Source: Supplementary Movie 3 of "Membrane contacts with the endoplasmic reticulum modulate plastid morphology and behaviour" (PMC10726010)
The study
The authors use time-lapse confocal imaging of living, stable transgenic Arabidopsis thaliana plants with fluorescently labelled plastids and ER to examine how the two organelles relate to each other in position, shape and movement.

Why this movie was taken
It is part of the basic observations of an envelope marker and the ER in the same cell. The double transgenic line expresses BnCLIP1-eGFP, a putative Brassica napus lipase found in small patches on the plastid envelope (green), and RFP-HDEL, retained in the ER lumen (red). Chlorophyll autofluorescence, marking the plastid body, is false coloured blue; overlap of all three colours can look white. Single panel, face-on view of one chloroplast, apparently sub-epidermal, in a hypocotyl cell of an 8-10-day-old seedling kept in the dark overnight. The caption mentions a white box marking an analysis region; it may not be visible in every frame. The caption gives 30 frames over 60 s (about 2 s apart); the file has 32. Scale bar 5 µm.

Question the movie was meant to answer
How are the BnCLIP1-eGFP patch and the ER tubules positioned relative to each other over time?

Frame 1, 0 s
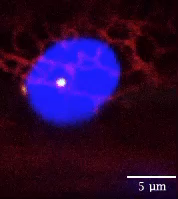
A single chloroplast, about 9 µm across, lies in the thin cytoplasm of a hypocotyl cell, enclosed in a mesh of ER. The two organelles depend on each other: in plant cells generally, plastids make fatty acids, the ER builds many of them into glycerolipids, and some lipid precursors return to the plastid, probably through close membrane contacts. BnCLIP1, a putative lipase gathered in small envelope patches, is a candidate marker for such sites. The ER is normally remodelled within seconds, largely by actin and myosin, so the movie asks whether tubules keep a fixed relation to the patch while the network rearranges.

At this moment RFP-HDEL outlines open polygons of ER in the cytoplasm beside the chloroplast, and fine tubules with small junctions continue over its face. One intense BnCLIP1 patch, roughly 1 µm wide, sits on that face along a tubule path that reaches it from one edge and appears to continue toward the opposite edge. A weaker spot at the nearby rim carries both eGFP and RFP signal, and may be a second patch beside ER. Overlap shows proximity only, since light microscopy cannot resolve a contact gap of tens of nanometres, and one frame cannot show whether the association lasts.

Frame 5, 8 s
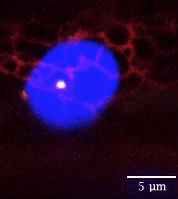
The ER is remodelling over the chloroplast within seconds, while the BnCLIP1 patch hardly moves on the envelope. The patch shifts about 0.25 µm, together with a similar small drift of the whole chloroplast, as expected if it is anchored in the envelope. The tubule path beside it moves further: its junction near the opposite rim slides roughly 1 µm, so the path's axis moves from about 0.5 to 0.8 µm from the patch's centre and now skirts its edge rather than running up to it. The tubule is therefore not held tightly along its length; a loose link and chance proximity both remain possible over 8 s.

Elsewhere on the face, a small ER polygon has collapsed into a single tubule by 6 s, probably as one side slid into and fused with its neighbour. The junction nearest the patch persists, so remodelling is uneven. The weaker rim spot slides about 0.5 µm along the edge, so it seems less fixed than the main patch. A short ER thread reaches it at 0–2 s but is gone by 4 s, so the spot has separated from the nearest resolved tubule while keeping signal from both markers.

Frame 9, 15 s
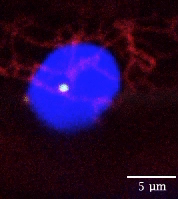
The ER keeps remodelling around a patch that stays put. The BnCLIP1 patch moves about 0.4 µm, roughly as the drifting chloroplast does, so it remains anchored in the envelope. The tubule beside it bows away until its axis lies about 1.1 µm from the patch's centre and a clear gap separates them at 10 s, then straightens and returns to touch the patch's edge by 15 s. Any link to this tubule is therefore loose or intermittent. BnCLIP1 signal in the patch falls by half at 10 s and is fully back by 12 s, which fits a brief slip of focus rather than protein leaving the patch, so the changing colour overlap there says little about contact.

The nearby junction stays about 1.6–1.7 µm from the patch while gaining a new connection. From 12 s a tubule links it to the chloroplast's upper rim, and the zigzag path beyond it broadens and straightens, possibly into a small cisterna. In the adjacent cytoplasm, a large polygon opens and a narrow loop forms, probably through actin-myosin pulling and membrane fusion. The rim spot now largely follows the chloroplast, which fits envelope attachment.

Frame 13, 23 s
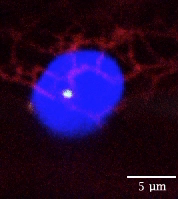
The ER exchanges its connections around the patch, while the BnCLIP1 patch and rim spot travel about 0.7 µm with the drifting chloroplast. The long tubule beneath the patch slips from its edge, leaves a gap by 19 s, then draws slightly closer. By 23 s it looks interrupted: its rim-side segment ends just short of the patch, and the other half starts below it. The patch stays bright and the chloroplast's edge sharp, so the tubule may have broken or lifted locally rather than the whole view losing focus. Its far junction slides further than the chloroplast, toward the lower rim, so this end is not fixed to the envelope.

Meanwhile the broad zigzag narrows into an arched tubule, supporting a short-lived cisterna. Two spurs hold the arch to the upper rim: the recent one above the junction frays at 17–19 s and is firm again by 23 s, while the older one at the arch's far shoulder has been there throughout. The arch's lower arm now reaches almost to the patch, and a fine strand drops between the neighbouring tubules on its rim side, so the patch sits at the foot of a small ER ring. Different tubules thus lie near one fixed patch, fitting transient tethering, though a dense ER mesh could bring them there by chance. In the adjacent cytoplasm, the narrow loop pinches into a thick bar at 17 s and gives way to a polygon.

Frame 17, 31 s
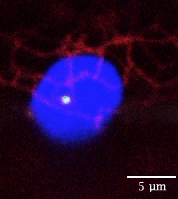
The long tubule beneath the patch is continuous again, so the gap at 23 s was probably a brief local lift out of the focal plane or a break that quickly rejoined. From 25 s its two halves line up as one faint strand, and by 31 s it crosses the face with a clear gap from the patch. The BnCLIP1 patch moves about 0.6 µm, much as the drifting chloroplast does, so the tubule is not following it rigidly.

The junction above stays about 1.8–1.9 µm from the patch, although its rim spur tilts and rights itself and its arm toward the patch fades by 31 s. This constancy may reflect an anchor at the junction itself, or simply drift shared with the chloroplast.

An RFP-HDEL concentration appears near the lower rim at 29 s, and by 31 s the junction about 1 µm away is bright. A lumenal swelling may have travelled there, or more ER may have entered focus. In the adjacent cytoplasm, tubules slide to enlarge a polygon, and a diffuse ER mass resolves into a strand, so remodelling extends beyond the chloroplast.

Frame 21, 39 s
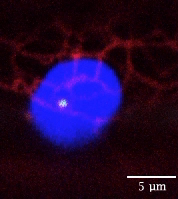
The long tubule swings away from the BnCLIP1 patch and then back toward it. Its axis is furthest, about 1.0 µm from the patch's centre, at 35 s and about 0.65 µm away by 39 s, when it grazes the patch's edge. Patch and chloroplast move about 0.4–0.5 µm over the interval, so their drift supplies part of the approach and the tubule's own sideways movement supplies the rest. This renewed closeness needs no active attraction by a tether, though a link could form once they meet.

Above, the upper-rim spur slides along the ER arch toward its crest, away from the patch, moving its junction from about 1.8 to nearly 3 µm from it. This weakens my suggestion that the junction is anchored. An RFP-HDEL-rich node forms where the spur crosses the rim by 37 s, perhaps from converging tubules. At 39 s a first faint ER strand appears across the open polygon beneath the arch. In the cytoplasm beside the chloroplast, tubules enclose a tiny new ring by 39 s.

The patch loses about a third of its eGFP signal and the rim spot nearly disappears, while the chloroplast's lower edge softens. Slow loss of focus explains all three better than BnCLIP1 leaving the envelope.

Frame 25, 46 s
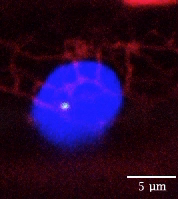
A probable ER body streams past while the ER near the chloroplast rearranges far more slowly. An intensely RFP-HDEL-rich object enters at 41 s beyond the mesh and slides along the field's edge at about 2–3 µm/s. Its length (over 5 µm) and brightness fit the rod-shaped ER bodies that store β-glucosidases in Arabidopsis seedlings, about 10 µm long and 1 µm wide (PMC3947992), and usually carried by actin-myosin streaming; a dense ER strand is possible. Whether it runs in this cell or a neighbour is not shown.

The BnCLIP1 patch moves only about 0.3 µm, with the chloroplast. The long tubule parts from it again, to about 0.9 µm at 43 s; by 46 s its rim-side half ends beside the patch and its far half almost vanishes. The patch is still dim and the chloroplast's lower edge is at its softest, so lost focus is the likelier cause than breakage.

A new ER strand persists as a faint band across the polygon beneath the arch, dividing what had been open space since the start. Above, the arch flattens as its two spurs draw together, from about 2.4 to 1.9 µm apart, while its elbow thickens into a node about 1.9 µm from the patch. Outside the rim, tubules gather into a broad mass by 46 s, perhaps a small cisterna, and the tiny ring opens and is lost.

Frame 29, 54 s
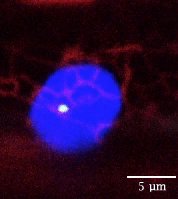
The ER closes in on the BnCLIP1 patch from several sides. Focus returns at 48 s, when the patch brightens nearly threefold in one frame, the rim spot reappears and the chloroplast's edge sharpens; the long tubule is whole, so the 46 s gap was probably lost focus. The tubule passes just below the patch at 48–50 s and meets its lower edge by 52 s. From 52 s RFP-HDEL concentrates against the patch's rim-side flank, while the ER polygon on that side shrinks from about 2 to 0.7 µm² by 54 s. Sliding tubules probably gather there as the polygon closes, although a lumenal widening or tilt is possible. Repeated approaches fit intermittent tethering, but proximity alone cannot prove it.

The strand beneath the arch is now plain: it runs from beside the patch, near the elbow's lower arm, to the arch's far shoulder, giving the patch another ER neighbour. The patch again shifts only about 0.3 µm, with the chloroplast. The arch's two spurs, about 1.5 µm apart since 48 s, hold that spacing, and the elbow stays 1.7–1.9 µm from the patch. Outside the rim, the broad ER mass persists but narrows, supporting a small cisterna, and tubules close a ring beside the chloroplast.

The probable ER body leaves by 48 s, and a second follows from 50 s in the same direction at about 2 µm/s, suggesting a shared track.

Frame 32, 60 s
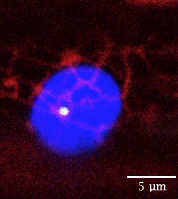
RFP-HDEL goes on gathering at the BnCLIP1 patch's rim-side flank while the polygon beside it shrinks to about 0.5 µm². The ER signal brightens over the whole view at 58 s, but the flank gains more than the surrounding network, so the local accumulation is probably real. It has now lasted at least 8 s, and the long tubule's far arm clears again by 56–58 s, making tilt or focus the likelier cause of that arm's fading.

The strand beneath the arch thickens, carrying a tiny loop at 56 s and a small broad patch of ER by 60 s, perhaps a minute cisterna. Above, the arch's crest becomes a thick bar whose two spurs splay toward the rim, so the whole resembles an X. The spurs still meet the crest about 1.5 µm apart and the polygon between them stays open, so two three-way junctions persist rather than one four-way node. That fits theory: under membrane tension a four-way junction should split into two three-way ones (PMC10339789).

The patch again shifts only about 0.3 µm with the chloroplast, and the elbow stays about 1.7 µm away. Across the minute, an envelope-anchored patch repeatedly regains ER neighbours, which fits intermittent tethering without proving it. Beside the chloroplast, the ring reopens into a hook. A third probable ER body crosses at about 3 µm/s, while the chloroplast barely moves.

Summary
An envelope-anchored BnCLIP1 patch keeps its place on the chloroplast while the ER around it is rebuilt within seconds. Over 60 s the patch and chloroplast travel together by about 2.9 µm. The ER over the face and in the adjacent cytoplasm broadly follows, so slow cytoplasmic flow or specimen drift probably contributes.

The long tubule beside the patch bows away at 10 s, returns by 15 s, and slips off again by 19 s. It is furthest again at 33–35 s, returns by 39 s, parts at 43 s, and stays close from 48 s. Its apparent break at 46 s was probably focus loss; the one at 23 s was local, either a brief break or a lift out of plane. A new ER strand forms beneath the arch from 39 s and runs to the patch's neighbourhood by 50 s. From 52 to 60 s RFP-HDEL concentrates at the patch's rim-side flank as the adjoining ER polygon shrinks. The arch's spurs draw together from about 2.4 to 1.5 µm between 39 and 48 s without merging. Probable ER bodies stream past from 41 s.

The patch's dimming at 10 s and from about 31 to 46 s is reversed in a single frame each time, so it reflects focus rather than loss of BnCLIP1. In plants generally, actin and myosin drive much of this motion (PMC4033215), and ER–plastid contacts probably serve lipid exchange; neither was tested here.

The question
The movie answers this partly. The patch stays within or beside the ER mesh throughout, but its nearest tubule touches it only intermittently at this resolution. The tubule's axis lies about 0.5–0.65 µm from the patch's centre, close enough for their images to meet, at 0–6, 15–17, 39 and 48–60 s. It is 0.8–1.1 µm away, apart from it, around 8–10, 14, 19, 29–35 and 43 s. The patch follows the chloroplast, while tubules slide past it. Other ER also comes close: the arch's lower arm, a fine strand forming a small ring above the patch, and the late strand beneath the arch.

This argues against a rigid, permanent link to one tubule and fits loose or repeated tethering. Chance meetings in a dense mesh remain possible: there is one main patch, one focal plane with drifting focus, no control position, and no resolution of membrane contact.

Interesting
1. A new ER strand crosses the polygon beneath the arch from 39 s, in space that had been open since the start, and one end lies beside the patch and elbow. The patch region could be a site where new tubules are captured, or the strand may have been lowered onto the envelope from above. The elbow itself keeps a similar distance from the patch but shifts about 0.7 µm relative to the chloroplast between 15 and 27 s, so it is at best a loose anchor. Confidence is high that the strand appears, low for its cause. Map new tubule ends relative to BnCLIP1 patches and to matched patch-free envelope across many cells.

2. RFP-HDEL gathers beside the patch at 52–60 s while the neighbouring polygon shrinks from about 2 to 0.5 µm². Tubules may be piling up against the patch, or the ER may widen there, enlarging a lipid-exchange site; tilt could mimic it. Confidence is moderate for the accumulation, low for its function. Use fast z-stacks, an ER membrane marker and correlative electron tomography.

3. Probable ER bodies pass at about 2–3 µm/s, while the chloroplast averages about 0.05 µm/s. The streaming lane may be mechanically separate from the cytoplasm holding the chloroplast, or may belong to a neighbouring cell. Similar RFP-HDEL-rich spindles are common in another movie of this double-labelled material, which supports their identity. Confidence is high for the speed difference, moderate to high for identity, low for the shared cell. Add a cell-border marker, apply latrunculin B, and image *nai1* or *nai2* mutants, which fail to form normal ER bodies (PMC3947992, PMC6959254).

